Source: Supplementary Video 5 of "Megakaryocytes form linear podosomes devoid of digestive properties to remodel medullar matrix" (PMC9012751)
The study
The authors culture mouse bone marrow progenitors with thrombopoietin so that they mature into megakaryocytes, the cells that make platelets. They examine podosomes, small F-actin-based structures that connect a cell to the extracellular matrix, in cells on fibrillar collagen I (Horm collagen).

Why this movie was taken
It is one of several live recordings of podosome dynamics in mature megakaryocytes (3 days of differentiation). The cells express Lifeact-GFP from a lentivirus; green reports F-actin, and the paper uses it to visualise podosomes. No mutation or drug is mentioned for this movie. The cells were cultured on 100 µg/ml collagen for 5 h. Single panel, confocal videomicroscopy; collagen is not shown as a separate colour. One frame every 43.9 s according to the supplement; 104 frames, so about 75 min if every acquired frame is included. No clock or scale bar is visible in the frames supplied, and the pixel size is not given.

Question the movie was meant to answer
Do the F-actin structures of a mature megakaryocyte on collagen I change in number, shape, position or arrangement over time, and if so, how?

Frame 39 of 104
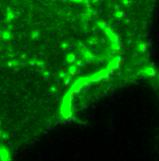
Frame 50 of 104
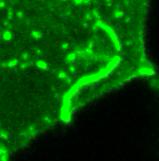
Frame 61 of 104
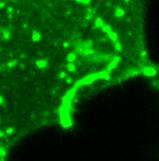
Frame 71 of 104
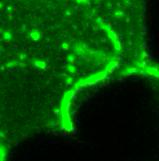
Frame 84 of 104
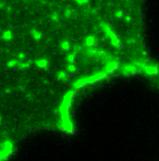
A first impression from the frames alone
The band curves first; the retreating margin later takes its shape and stops at it. Seen: at frames 42-51 the band is already strongly curved, while the margin beside it is nearly straight from tip to corner, with a strip of dim cytoplasm between them. From about frame 53 to 80 that strip narrows and the margin becomes concave. From about frame 83 to 104 the margin lies almost against the band and follows its curve, with little further retreat. So the band is not simply actin recruited to an edge that was already concave; order and shape fit the reverse. Inference: the band acts as a fixed barrier that sets the retracting edge and carries cortical load. Known: cell edges form concave arcs between adhesions under tension. An edge pinned along the whole length of a linear podosome, rather than at its ends, would be a mechanical role beyond turnover, and the notes do not state it.

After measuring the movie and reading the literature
A retreating cell edge settles beside an actin band
In one cell, the edge pulled back into a hollow curve and settled just outside an actin band that was already mostly curved, but neighbouring edge with no band beside it slowed in much the same way, so the movie does not show that the band stopped the edge.

The deciding tests cannot be run on this file: laser cutting of the band, a membrane label and labelled collagen in this field. The one available control, edge without a band, came out against a band-specific stop. Everything below rests on 1 bay in 1 cell.

Seen: in a mature megakaryocyte on collagen, short actin pieces join into a long curved band near the margin. The middle of the band holds a fitted radius of 35-38 pixels from about frame 41, while the margin beside it is still nearly straight. The margin then retreats from 20-24 to 10-12 pixels from the band line, becomes concave and slows from 0.86 to 0.04 pixels per frame at every threshold tried. So the first reader's order is right for the middle of the band, and actin recruitment to an already hollow edge is rejected there.

Several measurements go against the stronger claim. The slowing is smooth, not a sharp arrest, and a gap remains: never below 2 pixels in 62 frames, although glow from the saturated band blurs its true width. The margin lay at almost the same distance in frames 1-8, before part of the band existed. The band's outer tip lengthened while the margin hollowed, so that part did not curve first. A focus-like step at frame 42 blurs the onset. Band-free edge to the right relaxes with a time constant of 16.5 frames against 17.5 beside the band; the left stretch gives 8.0. The right stretch belongs to the same arc, so this control is imperfect. The upper right margin also halts far from the upper band.

For the band: the edge does not cross it and stays nearly parallel, and a shifted copy of the band fits the late edge slightly better than a circle in most late frames. The paper finds adhesion proteins, myosin IIA and collagen receptors on these structures.

Inferred: the simplest account, about 60%, is a contractile arc anchored at the band's tip and the right-hand contact. Concave circular arcs between adhesions are known. An unseen collagen fibre guiding both band and edge (18%) and a true line anchor (17%) remain open.

The paper prints this recording in Fig. 3a, hollow margin included, but discusses fusion and nucleation. Fig. 6 shows scalloped cells on crosslinked fibres without a time course. None of 4 other movies tests the claim, and 7 searches found no report of edge arrest at a linear podosome, which is weak evidence of absence.

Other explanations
1. Linear podosome or its adhesion ring anchors the edge along its length: about 17%. For: the edge does not cross in 1 of 1 bay, and stays nearly parallel from about frame 76 (offset sd 1.3-2.0 px). The paper finds talin, vinculin, myosin IIA, active beta1 and GPVI on these structures. Against: smooth slowing, no resolved contact, band-free edge with a similar time constant, prior rest at the same distance. 'Fixed barrier carrying cortical load' has no measurement behind it.
2. Collagen fibre, or adhesion along it, guides both band and edge: about 18%. For: linear podosomes always lie on fibres in this paper; the edge rested near the same line in frames 1-8. Against: collagen is not imaged here.
3. Focus, drift or glow makes the whole effect: about 5%. The focus-like step and glow are real, but a 10 px retreat over tens of frames at three thresholds is not explained by them.
4. Actin recruited to an already concave edge: rejected for the middle of the band, which curved first; open for the outer tip, which lengthened during retreat.

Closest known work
Nearest opened: PMC8391736 (by keyword). U2OS cells form nearly circular, inward-bent actin arcs between adhesions, explained by line tension over surface tension. Same: concave arc between anchors. Differs: no podosomes, no adhesive actin line behind the edge. Left as new: only that the arc here comes to rest close to, and nearly parallel with, a pre-curved linear podosome (1 bay).
PMC9012751 (source, opened): same recording; traction by linear podosomes; margin not analysed.
PMC12364889 (opened by keyword): later megakaryocyte review; linear podosomes as traction structures; retrieved passages do not describe edge arrest.
PMC3037472 (not opened, abstract opening only): podosomes sustain an extending leading edge; not retreat.
PMC5490010 (not opened, abstract opening only): actomyosin cable at the edge of transcellular tunnels limits widening.

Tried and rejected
Drift (about 1 px). Threshold choice (three agree). Shape as discriminator: shifted band narrowly better than a circle in most late frames, too close to decide; a fixed-offset band, with only one parameter, is worse (rms 1.2-2.3). Tip-to-corner sag was unstable because of contour landmarks and filopodia, so not used. Left-bay radius is noisy. Exponential relaxation compared between band and band-free edge: no band-specific arrest found. Other movies gave no test.

